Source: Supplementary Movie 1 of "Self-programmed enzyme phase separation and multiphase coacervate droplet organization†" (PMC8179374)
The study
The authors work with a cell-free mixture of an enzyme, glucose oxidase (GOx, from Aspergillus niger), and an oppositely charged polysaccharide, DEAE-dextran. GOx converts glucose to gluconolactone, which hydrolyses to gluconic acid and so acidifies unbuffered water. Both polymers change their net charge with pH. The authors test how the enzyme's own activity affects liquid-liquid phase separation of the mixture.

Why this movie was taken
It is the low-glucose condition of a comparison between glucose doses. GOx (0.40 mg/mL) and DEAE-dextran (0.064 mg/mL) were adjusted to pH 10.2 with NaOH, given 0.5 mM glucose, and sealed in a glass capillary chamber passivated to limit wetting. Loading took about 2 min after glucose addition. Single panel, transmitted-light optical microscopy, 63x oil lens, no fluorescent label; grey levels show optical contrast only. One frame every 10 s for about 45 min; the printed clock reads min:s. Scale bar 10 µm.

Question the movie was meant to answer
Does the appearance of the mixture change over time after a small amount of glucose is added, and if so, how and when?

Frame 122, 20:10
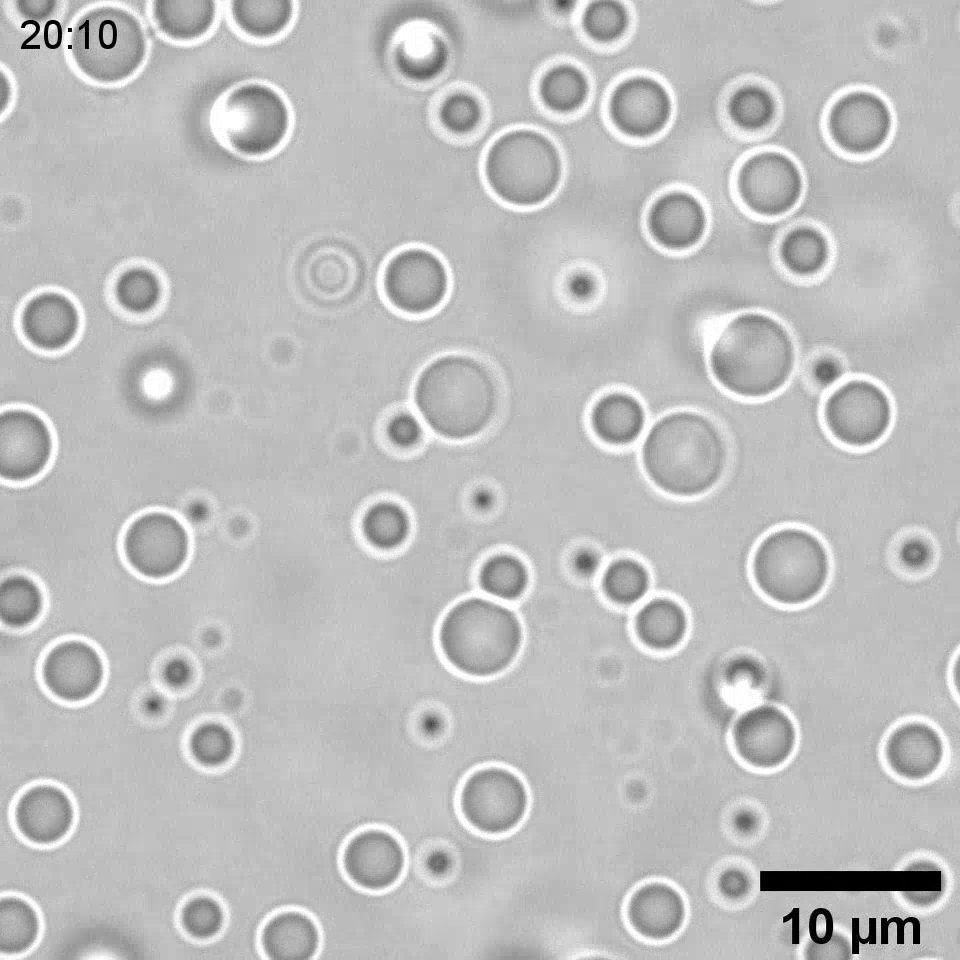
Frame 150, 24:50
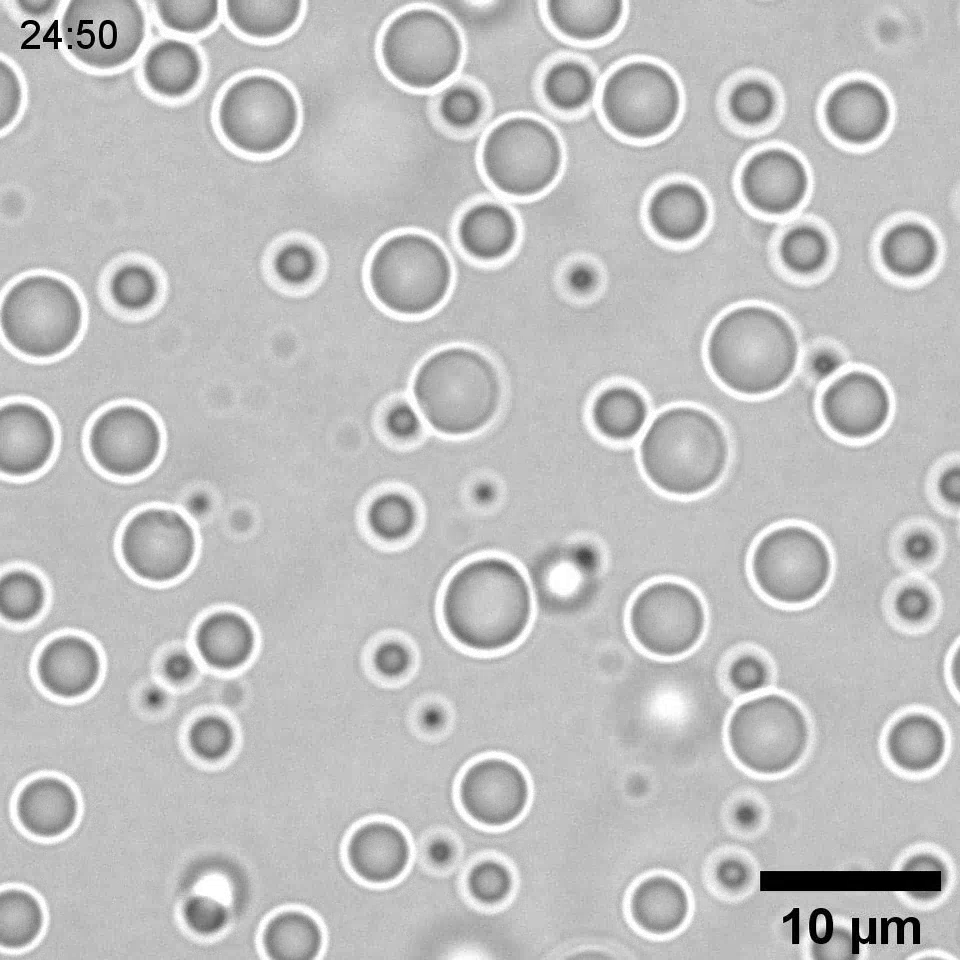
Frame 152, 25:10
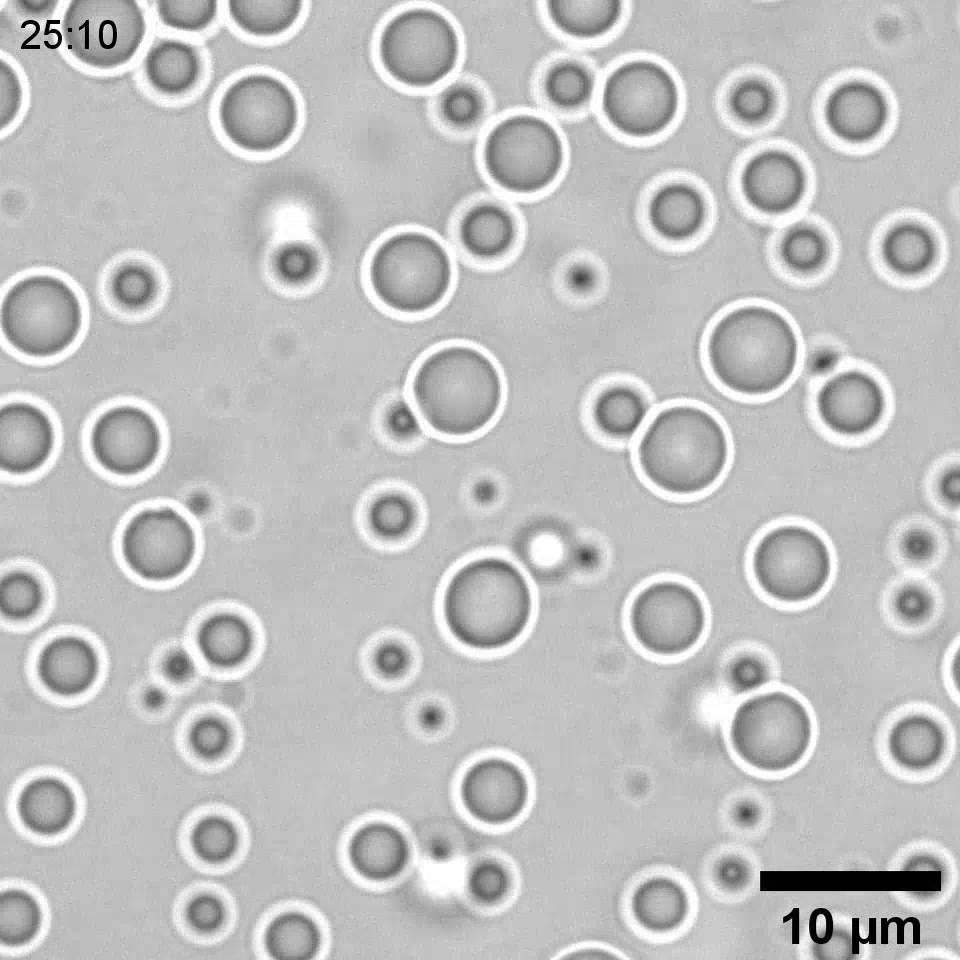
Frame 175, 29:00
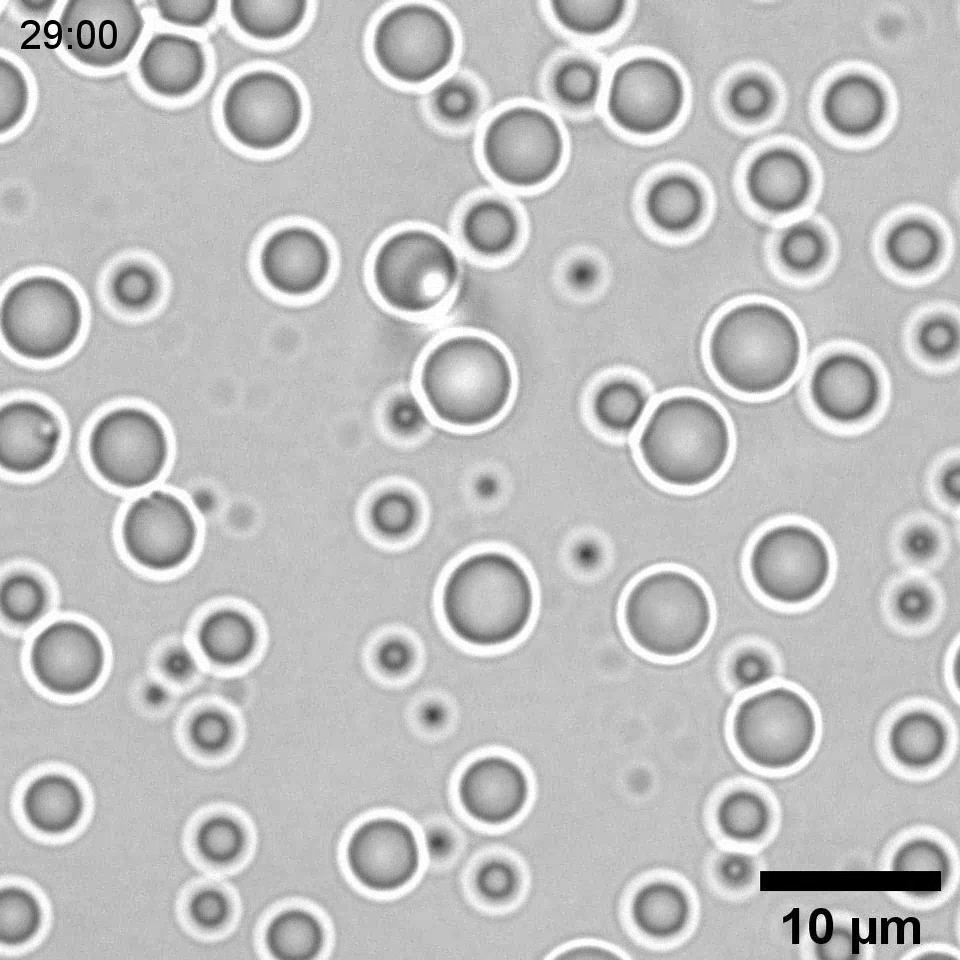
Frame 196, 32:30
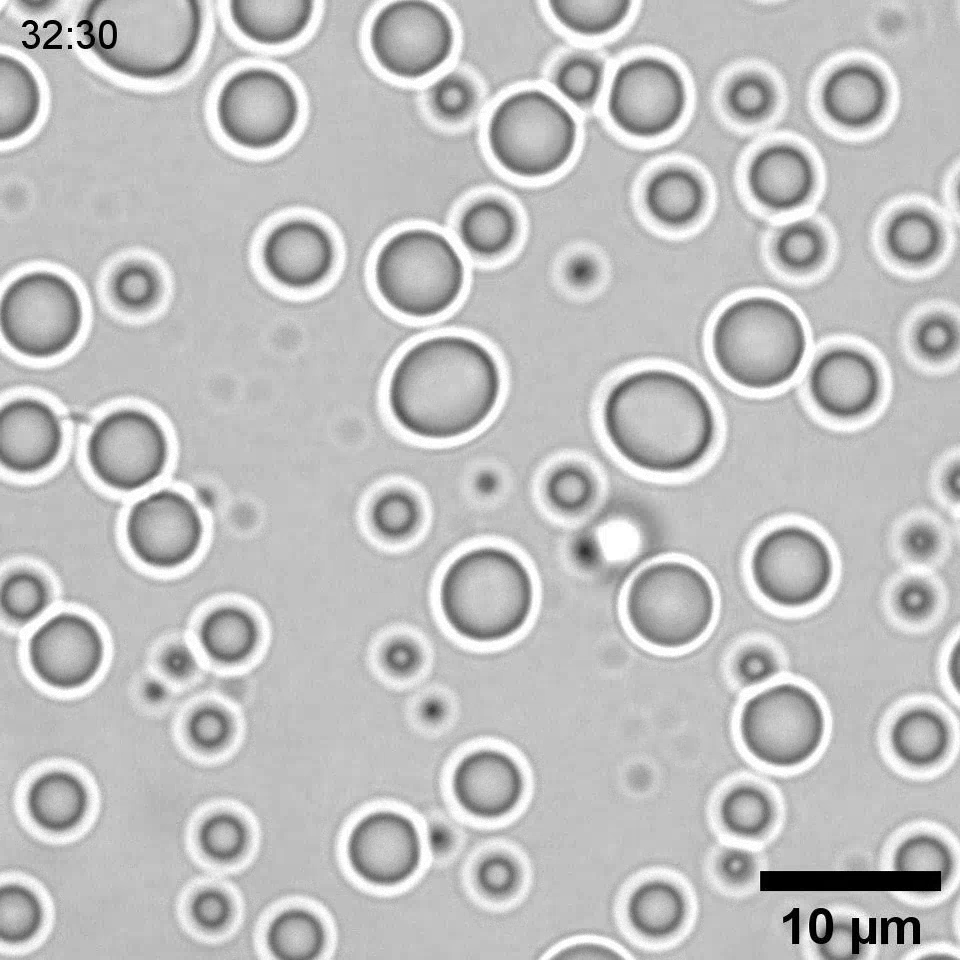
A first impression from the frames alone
The same condensate rounds within about 10 s early on but stays oval for minutes later. The frames show early fusion products that are round by the next sample. Products formed after about frame 180, and especially after frame 223, keep the long axis of the parent pair. The narrow oval right of centre, first shown fused in frame 231, has barely shortened by frame 270, although it is smaller than earlier products that rounded fast. Shape relaxation should be quicker in smaller drops, so size alone does not explain the slowdown. Inference: either surface adhesion rises and pins the base, or the GOx-DEAE-dextran liquid becomes more viscous, perhaps as slow lactone hydrolysis keeps shifting charge. An ageing or wetting change timed by an enzyme reaction would be a useful result.

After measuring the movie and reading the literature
Late-fused droplets stay oval, probably stuck to glass
In this movie the two clearest early droplet mergers became round within about 20 seconds, while all six automatically detected mergers after about 34 minutes stayed oval, most likely because the droplets' bases spread and stick to the glass, although no measurement of the base or of the liquid itself was available.

What could not be tested comes first: there is no side view, FRAP, chamber pH or late fusion away from the glass, so the mechanism is inferred from shape alone.

The observation holds for droplets merging side by side. Early in the 0.5 mM glucose movie, the pear-shaped product at frame 110 went from aspect ratio 1.43 to 1.06 in one 10 s frame, and the pair merging at frame 111 was already round (1.03). A third, at frame 129, was intermediate (1.09) and became fully round only after many minutes. All six automatically detected pair fusions after frame 200 were oval (1.36-1.79). The narrow oval, formed between frames 224 and 225, went only from 1.59 to 1.46 in 450 s, at a diameter like the early products. Two bodies picked by eye (frames 181 and 187) stayed near 1.12-1.15. Droplets landing from above often left round products at frames 135-165; later ones were not counted.

The late events have two speeds. The waist largely fills within one frame, then the outline nearly stops. The paper's own fusion measurement, 0.56 s per µm in another preparation, predicts about 1 s for the narrow oval. A uniform thickening would have to be about 2000-fold, which fast neck filling contradicts.

A held base accounts for both speeds. Retention of the parents' projected area rises from 0.12 (frame 111) and 0.43 (129) to 0.64 (209) and 0.85-1.09 later. Droplet jitter falls from 50 to 12 nm. One 25 mM fusion makes a similar oval that keeps its outline while dissolving, but no early fusion there gives a contrast.

Several results limit this reading. Even 50 nm is far below free diffusion, so tracked droplets were already held at frame 95; the contact must have grown or tightened, not begun. The 25 mM jitter was low throughout. Frame 129 depends on the threshold, retention above 1 means spreading or bias, and frame 111 later lost some roundness. An elastic skin remains possible.

The first reader offered adhesion or thickening. Adhesion is favoured (about 80%), uniform thickening disfavoured, and timing by the enzyme untested; the hint that clock time matters rests on one pair against one.

The authors already report late partial wetting and loss of spherical shape, and Fig. 2d shows the ovals. Fig. S7 was read by caption only. What remains new is the graded change of fusion outcome in eight fusions of one movie. This is a modest surface effect: in this movie, late fused shapes should not be read as liquid viscosity.

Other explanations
1. Gelled skin or viscoelastic arrest, about 12%. For: a fast stage followed by a stall is possible, and touching pairs persist before merging (f200-224). Against: falling jitter points to the glass, and the single 25 mM oval holds its outline while dissolving. Untested without FRAP or free late fusions.

2. Uniform viscosity rise, about 4%. For: slow late creep. Against: the paper's η/γ of 0.56 s/µm (measured at pH 7.4 and lower concentration) predicts about 1.2 s for the narrow oval (R about 2.2 µm). The creep would need a rise of about 2000-fold, while neck filling within 10 s allows roughly 10-fold (inference).

3. Early fusions only between unattached droplets: as a complete explanation about 2%. Partly true. f111: the upper parent landed at 106-107, but the lower had sat there since at least 96 and the pair touched for about 40 s. f110: the left parent landed at 108-109 while the right was already on the surface. f129: both at the surface in contact about 3 min, still near round. So attached droplets could round early; the contrast is weakly against firmly attached.

4. Size, crowding or optics, about 2%. Against: f225 and f231 (4.4, 4.0 µm) nearly match f110 and f111 (4.6, 4.1 µm); the narrow oval is isolated; thresholds 8-16 keep the trend.

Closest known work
Nearest, opened: PMC8179374 (the source). Same movie; it already names late partial wetting and, separately, measures fast fusion. Left as new: the graded change of pair-fusion outcome with time (8 automatic fusions), the two-stage shape change, and one similar oval at 25 mM.

PMC11480758 (opened, passages): ELF3 condensates wet glass (contact angle about 31°) and contact-line motion is used to derive viscosity. Same physics; no fusion arrest with time in the passages read.

PMC8514506 (opened, passages): fusion speed from viscosity, interfacial tension and shear relaxation, with suspended droplets between trapped beads; no pinned fusion in the passages read.

PMC11919390 and PMC8861058 (not opened, abstracts only): condensate contact angles on substrates; contact-line mobility in general.

Eight searches, titles and abstracts of open papers only, gave no report of time-dependent arrest of fused coacervates on passivated glass. My previous draft wrongly said ten.

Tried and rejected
- Area-jump list: mixes landings from above, flicker and the refocus, and was cut off near frame 168. Not used for counts, but it shows round outcomes at 135-165.
- Exponential fits: meaningless or negative for f111; f181 gives no motion. Used only as rough creep rates.
- First batch run returned nothing and was redone. f231 was missed by the second detection run and recovered with checks.
- f110 has no usable parent areas; f181 and f187 have suspended third drops. None has a retention value.
- The 25 mM event loses its parents at threshold 16; retention comes from thresholds 8 and 12.
- Calling early droplets freely mobile: withdrawn, because 50 nm jitter is far below free diffusion.
- Separating surface time from clock time: too few clear landings.

